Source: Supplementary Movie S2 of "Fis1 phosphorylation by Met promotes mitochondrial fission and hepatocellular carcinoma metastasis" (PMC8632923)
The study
The authors work mainly with human liver cancer cells (Huh7) and ask whether the receptor tyrosine kinase Met, which is activated by hepatocyte growth factor (HGF), has any bearing on mitochondria and on cell movement. They use live imaging, biochemistry, and gene knockout with re-expression.

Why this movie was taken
It shows Huh7 cells not treated with HGF, as the control for a companion movie of HGF-treated cells. A single panel, in greyscale, shows the mitochondrial label. The marker is not named for this movie; the methods describe live Huh7 cells with mitochondria stably marked with mCherry, so that is likely but unsure. For recordings of mitochondrial division, the methods give one time point every 15 s, 200 time points, and 7 slices over 3 µm, on a CV1000 or Olympus live imaging system with a 100× oil objective. This file has only 20 frames, so its real frame interval is uncertain. No clock or scale bar is visible in the frames supplied.

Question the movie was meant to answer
What shape do the mitochondria have in untreated Huh7 cells, and do individual mitochondria divide or otherwise change over time?

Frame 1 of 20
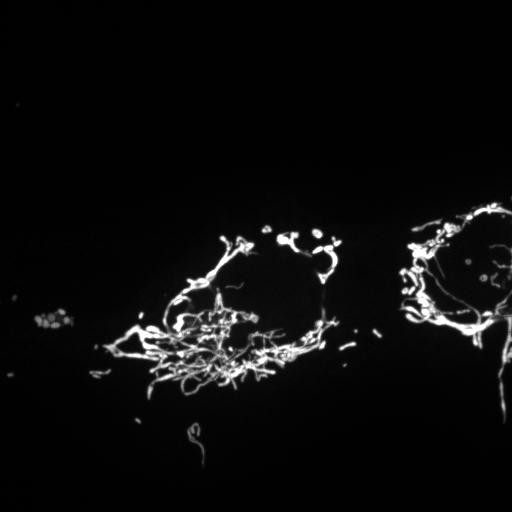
These Huh7 liver cancer cells keep their mitochondria in a network whose shape depends on the balance between fusion and fission. From other work, mitofusins join the outer membranes and OPA1 the inner ones, while Drp1 assembles on the surface and constricts the tubule until it divides; motors on microtubules spread the products through the cytoplasm. The study asks whether HGF, acting through Met, shifts that balance. These cells have had no HGF, so they set the baseline.

At the start, that balance favours elongated mitochondria. In the more complete cell, long, thin, branched tubules crowd one side of a large unlabelled area, which is almost certainly the nucleus, and only a narrow rim of mitochondria wraps the rest. That dense side may surround the microtubule-organizing centre, though nothing here marks it. The neighbouring cell also rings its nucleus with tubules, mixed with shorter, rounder pieces. A few short rods and one long, looped filament lie away from the main network, so the population is not uniform. If the stack was projected, crossing tubules need not be fused. The dim cluster of round bodies farther out is ambiguous: swollen mitochondria, label in degradative vesicles or debris. One frame cannot show whether any tubule is dividing.

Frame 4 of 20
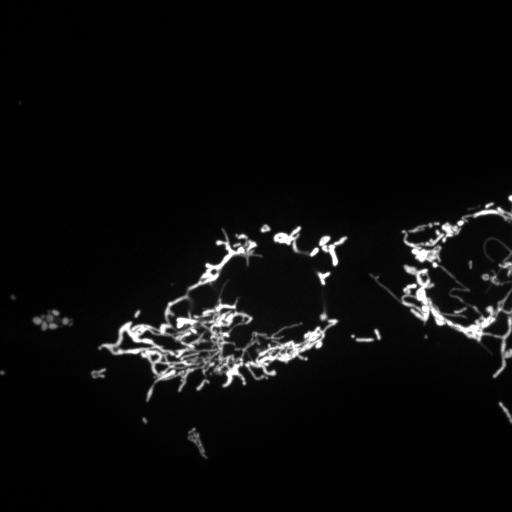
These untreated cells keep remodelling their mitochondria without losing the elongated network: individual tubules bend, reach out and separate while the dense mass beside the nucleus persists. The clearest division candidate is the curved mitochondrion on the sparse side of the nucleus. It is continuous at first, then parts into two pieces whose gap is still there in the current frame, as expected if Drp1 constricted it, although two touching mitochondria sliding apart could look the same.

A smooth loop at the network's outer margin is drawn into a sharp corner, then disappears, leaving short free ends and fragments. That suggests pulling, probably by microtubule motors, followed by breakage or refolding. The neighbouring cell extends a thin tubule toward this one, also probably motor-driven. The isolated looped filament crumples into a compact mesh, whereas the dim round cluster hardly changes, making an active mitochondrial network there less likely.

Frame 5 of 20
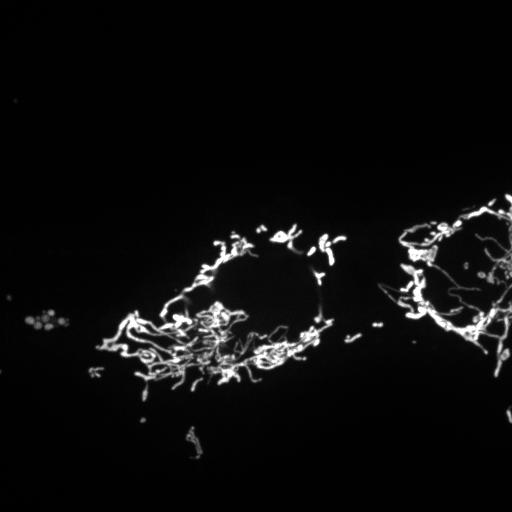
The untreated cells keep their elongated mitochondrial network but redraw its connections, and much of the change looks like pulling and bending rather than breaking up. The thin, straight tubule reaching over the nucleus from the dense mass is replaced by an angular loop, and another straight projection nearby is gone, probably withdrawn or moved out of focus. The neighbouring cell's outreaching tubule has shortened, so that extension was reversible, as expected if opposing motors or elastic recoil act on it.

A few sites hint at division. The rim strand now ends bluntly beside the dense mass, with only a faint link, and a small body beyond the rim becomes two-lobed. At the network's outer edge, a bulb hangs from a very narrow neck without separating; that could be Drp1 constriction or traction stretching the tubule. None is proven, because tubules change substantially between frames. The dim round cluster still barely changes.

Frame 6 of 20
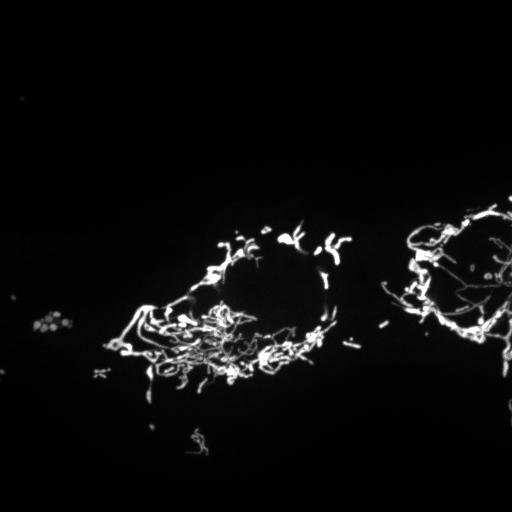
The untreated cells keep an elongated mitochondrial network, and the break suspected in the rim strand at the last interval now looks weaker. The strand again reaches the dense mass through a thin bridge, so its blunt end was probably a bent or out-of-focus stretch, though re-fusion is possible. The small body beyond the rim stays two-lobed without parting, as a constricted or folded mitochondrion would.

The hanging bulb has become two swellings joined by a fine thread. A tubule can bead like this when stretched, or when Drp1 or ER tubules constrict it; in other cells such pearling is often reversible (PMC13627768), so a narrow neck alone does not show fission. On the sparse side of the nucleus, the dim filament between two mitochondria persists, so there is no sign of separation there.

At the network's outer corner, tubules straighten and gather into one thick, smooth bend, as if pulled taut and bundled, perhaps fused. In the neighbouring cell, thin tubules over the nucleus now meet at an apparent branch point, which could be fusion or crossing.

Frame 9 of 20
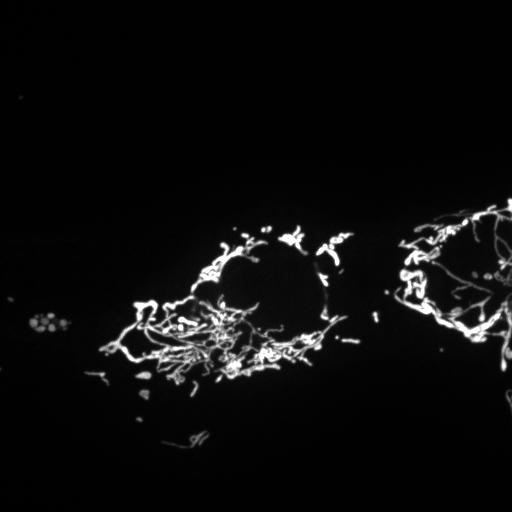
The untreated cells now give their strongest evidence of mitochondrial division, while most of the network stays long and tubular. The beaded tubule at the network's outer edge comes apart in two steps. The thread between its swellings goes first, and that break holds through three frames; the upper swelling keeps touching the network a little longer and stands free only in the current frame. A break at a pre-existing constriction fits Drp1-driven fission, although tension may have helped, and the second step is too fresh to call lasting.

Elsewhere connections look reversible. The rim strand parts partway along its length and meets itself again, by re-fusion, simple contact or a shift in focus. The dim link on the sparse side of the nucleus still holds.

The thick outer bend is drawn into a spike, then buckles into a kinked loop, probably as pulling is released. The isolated filament pays out a long tail, while the neighbouring cell's large loop opens into free ends.

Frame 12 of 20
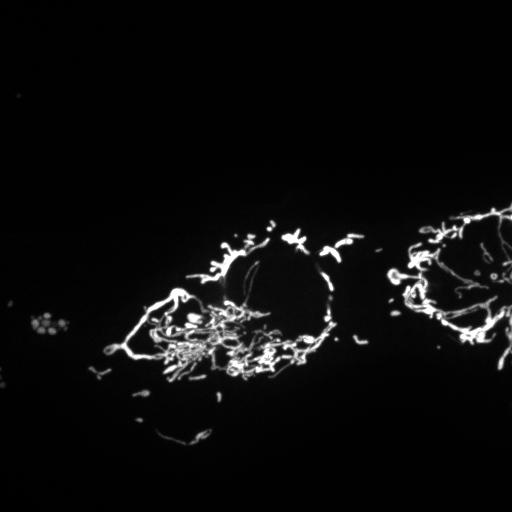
The untreated cells undo some separations as they make others, so this looks like exchange around a stable elongated network. Of the two bodies that came off the beaded tubule, the upper one is attached again almost at once, as a bulb-ended tubule of the dense mass, so it was free only briefly; re-fusion fits, but so does simple contact. Its partner stays detached and has drawn out a thin tail.

The rim strand parts again and stays apart. The piece left on the dense-mass side merges into the thick outer strand, while the rim's own free end first shoots outward, then partly shortens, as expected if a motor pulled it and then lost grip. A dim strand, probably just out of focus, still runs along the nucleus toward the dense mass, so the rim may not be isolated. The kinked outer loop straightens into a thick, smooth strand, probably under renewed tension, and its tip becomes a small ring.

Thin tubules reach over the nucleus from both sides, then form a narrow hairpin rising from the dense mass. The neighbouring cell pushes out a bulb on a stalk; the bulb's darker centre suggests a curled tubule or local swelling.

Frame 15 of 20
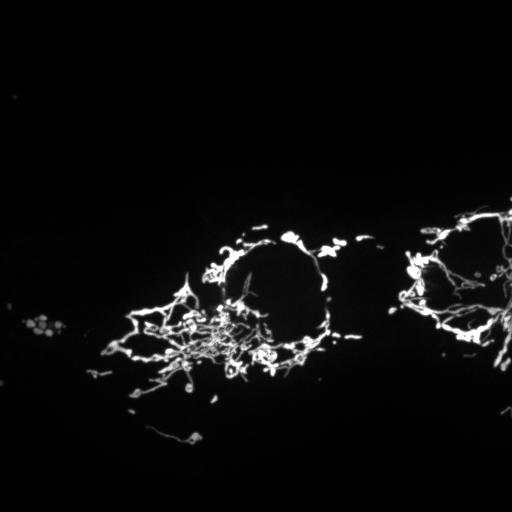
The untreated cells bring some separated mitochondria back into the network while loosening one of its thickest strands, so elongation still looks like a balance between joining and separating. Outside the dense mass, tubules grow outward until one meets the tailed body that had stayed detached. They now look continuous, consistent with mitofusin- and OPA1-driven fusion, though contact would look the same without evidence of shared contents. On the sparse side, a thin tubule closes the gap between the clump of mitochondria and the piece that parted from the curved mitochondrion at the start. If these have fused, that piece has joined a new partner; a tubule moving into focus is the alternative. Nearer the dense mass, a loose rod is replaced by a dark-centred bulb on a stalk from the network, perhaps by a similar joining plus curling or swelling.

The thick outer strand opens into a jagged mesh with cross-links and a sharp spike. Its tubules were therefore probably bundled rather than wholly fused, and are now pulled in several directions. Other projections reverse: the nuclear hairpin shortens, the rim strand's free end coils up, and the neighbour's stalked bulb draws in. The dim strand along the nucleus sharpens into a beaded link between rim and dense mass.

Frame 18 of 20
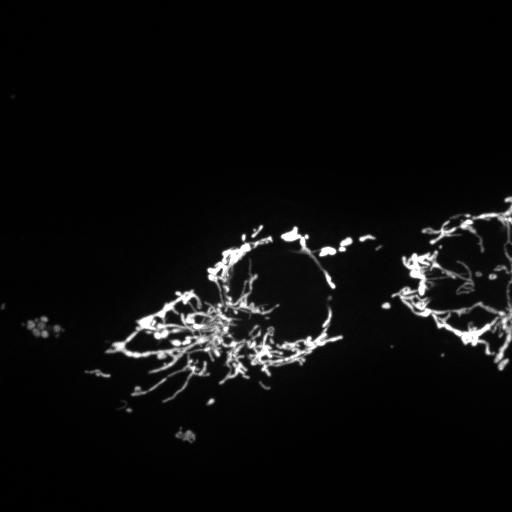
The untreated cells rearrange their elongated network around a spot beside the nucleus without breaking it up. Tubules of the dense mass already converged roughly there at the start; what changes is that a gap opens between that spot and the tubules along the nucleus's edge, so the fan stands out. This suits my guess that microtubules focus there, but it is not a new radial pattern, and no microtubule marker confirms it.

The dark-centred bulb outside the dense mass gives way to a long, straight tubule, so it was probably curled rather than swollen. In other cells, KIF5B extends and retracts such tubules along microtubules (PMC7478960). The neighbouring tubule still reaches the once-detached body, which favours a real join, but it becomes beaded and thins near the network. At the far end of the rim, a loose rod gives way to a straight extension continuous with the network, another fusion candidate. Conversely, clumped mitochondria on the sparse side spread into separate pieces, by division or by touching bodies moving apart, while the newly formed bridge beside them holds.

The outer spike withdraws early, and the isolated filament loses its tail and folds into a compact mesh, so such extensions remain reversible. Two strands now link rim and dense mass, and a thin tubule from the rim reaches over the nucleus toward the hairpin.

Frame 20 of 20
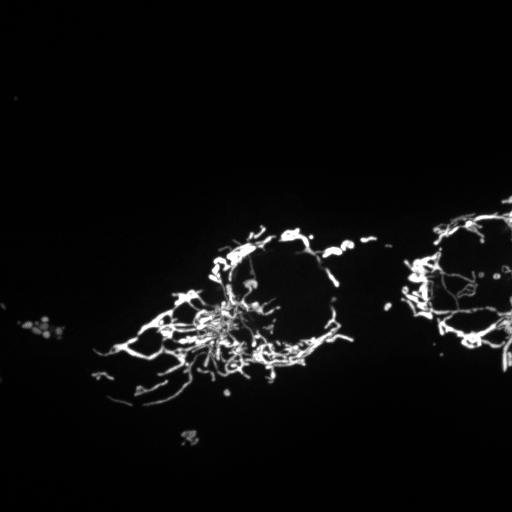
The untreated cells end with their elongated network intact, although one tubule gives a good division candidate. The beaded tubule reaching the once-detached body thins further, then parts close to the spot that had already narrowed near the network. The freed piece keeps a length of tubule, so the body probably did fuse and the tubule was then cut at a new site. Narrowing followed by a break fits Drp1, but a stretched, pearled tubule could also snap, and the gap is seen in only one frame.

Alongside, another tubule lengthens toward a loose filament, but a gap remains. A loose rod near the nucleus moves up to touch the network, and the outer tubules form a polygonal mesh. On the sparse side, two bodies I described as spreading draw close again, favouring shifting contacts over division there. A tubule over the nucleus curls or swells into a cup-shaped bulb, and a thin strand crosses the gap beside the convergence spot.

Across the movie, separations are repeatedly followed by apparent rejoining, and the number of separate pieces shows no upward trend, so there is no progressive fragmentation. This is a baseline only; HGF's effect needs the companion movie.

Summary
These untreated Huh7 cells keep an elongated mitochondrial network while constantly changing its connections. From other work, Drp1 divides tubules, mitofusins and OPA1 fuse them, and motors move them along microtubules. None of these proteins is labelled here. Times are frame numbers because the real interval is uncertain.

At frame 1, long, branched tubules crowd one side of the nucleus, with a sparse rim and shorter bodies elsewhere. A curved mitochondrion on the sparse side parts by frame 3. A bulb on a narrow neck beads by frame 6; its thread breaks at frame 7, and the upper swelling is free only at frame 9, then attached again at frame 10. The lower body stays free until a tubule reaches it at frame 15. That tubule beads and thins from frame 17 and parts, at a new site, at frame 20. Also at frame 15, the piece that parted at the start gains a thin bridge to another clump, which lasts to the end. The thick outer strand kinks at frame 9, straightens by frame 12, and opens into a mesh by frame 15. Separation is repeatedly followed by apparent rejoining, as in HeLa cells, where fission and fusion often come as linked pairs and balance (PMC3359327). The network does not progressively fragment.

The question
Partly. The shape is clear: mitochondria are mainly long, branched tubules in every frame, with a minority of short rods and round bodies, especially on the sparse side of the nucleus and in the neighbouring cell. Individual mitochondria clearly change shape, position and apparent connections.

Division is likely but not proven. The best candidates are the curved mitochondrion at frames 1–3, the beaded tubule whose thread breaks between frames 6 and 7, and the tubule that narrows and parts at frames 17–20. Frames 10 and 15 suggest fusion. Wide sampling (tubule patterns in successive frames correlate at only about 0.5), crossing tubules and focus shifts prevent certainty or a reliable division rate. The companion HGF recording has more separate pieces for its labelled area (5.3–6.5 against 3.3–4.7 per 1,000 labelled pixels), but already at its first frame and without a rise. With one recording each and differently spread cells, that fits a more divided network under HGF but cannot prove HGF caused it.

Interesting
First, tubules converge near one side of the nucleus from the start, and a gap makes this spot stand out by frames 18–20; overall radial alignment does not increase. Microtubules focused at the centrosome could organize it, and the gap may be tubules moving out of focus. I am moderately sure of the convergence, less of its cause. Imaging tubulin and pericentrin, then depolymerizing microtubules with nocodazole, would test it.

Second, the isolated filament repeatedly extends and folds: looped with a tail at frame 1, crumpled at 5, tailed at 9 and 15, and compact at 20. Motor pulling followed by elastic recoil could explain this; in other cells KIF5B extends and retracts mitochondrial tubules (PMC7478960). The shape changes are clear, the mechanism a guess. Faster imaging with labelled microtubules and acute kinesin or dynein inhibition would test it.

Third, the dim cluster of round bodies drifts and rearranges slightly but never forms tubules. It could be label in lysosomes, damaged mitochondria or debris. I am confident that it behaves differently, not of its identity. LAMP1, an outer-membrane marker and a membrane-potential dye would distinguish these.

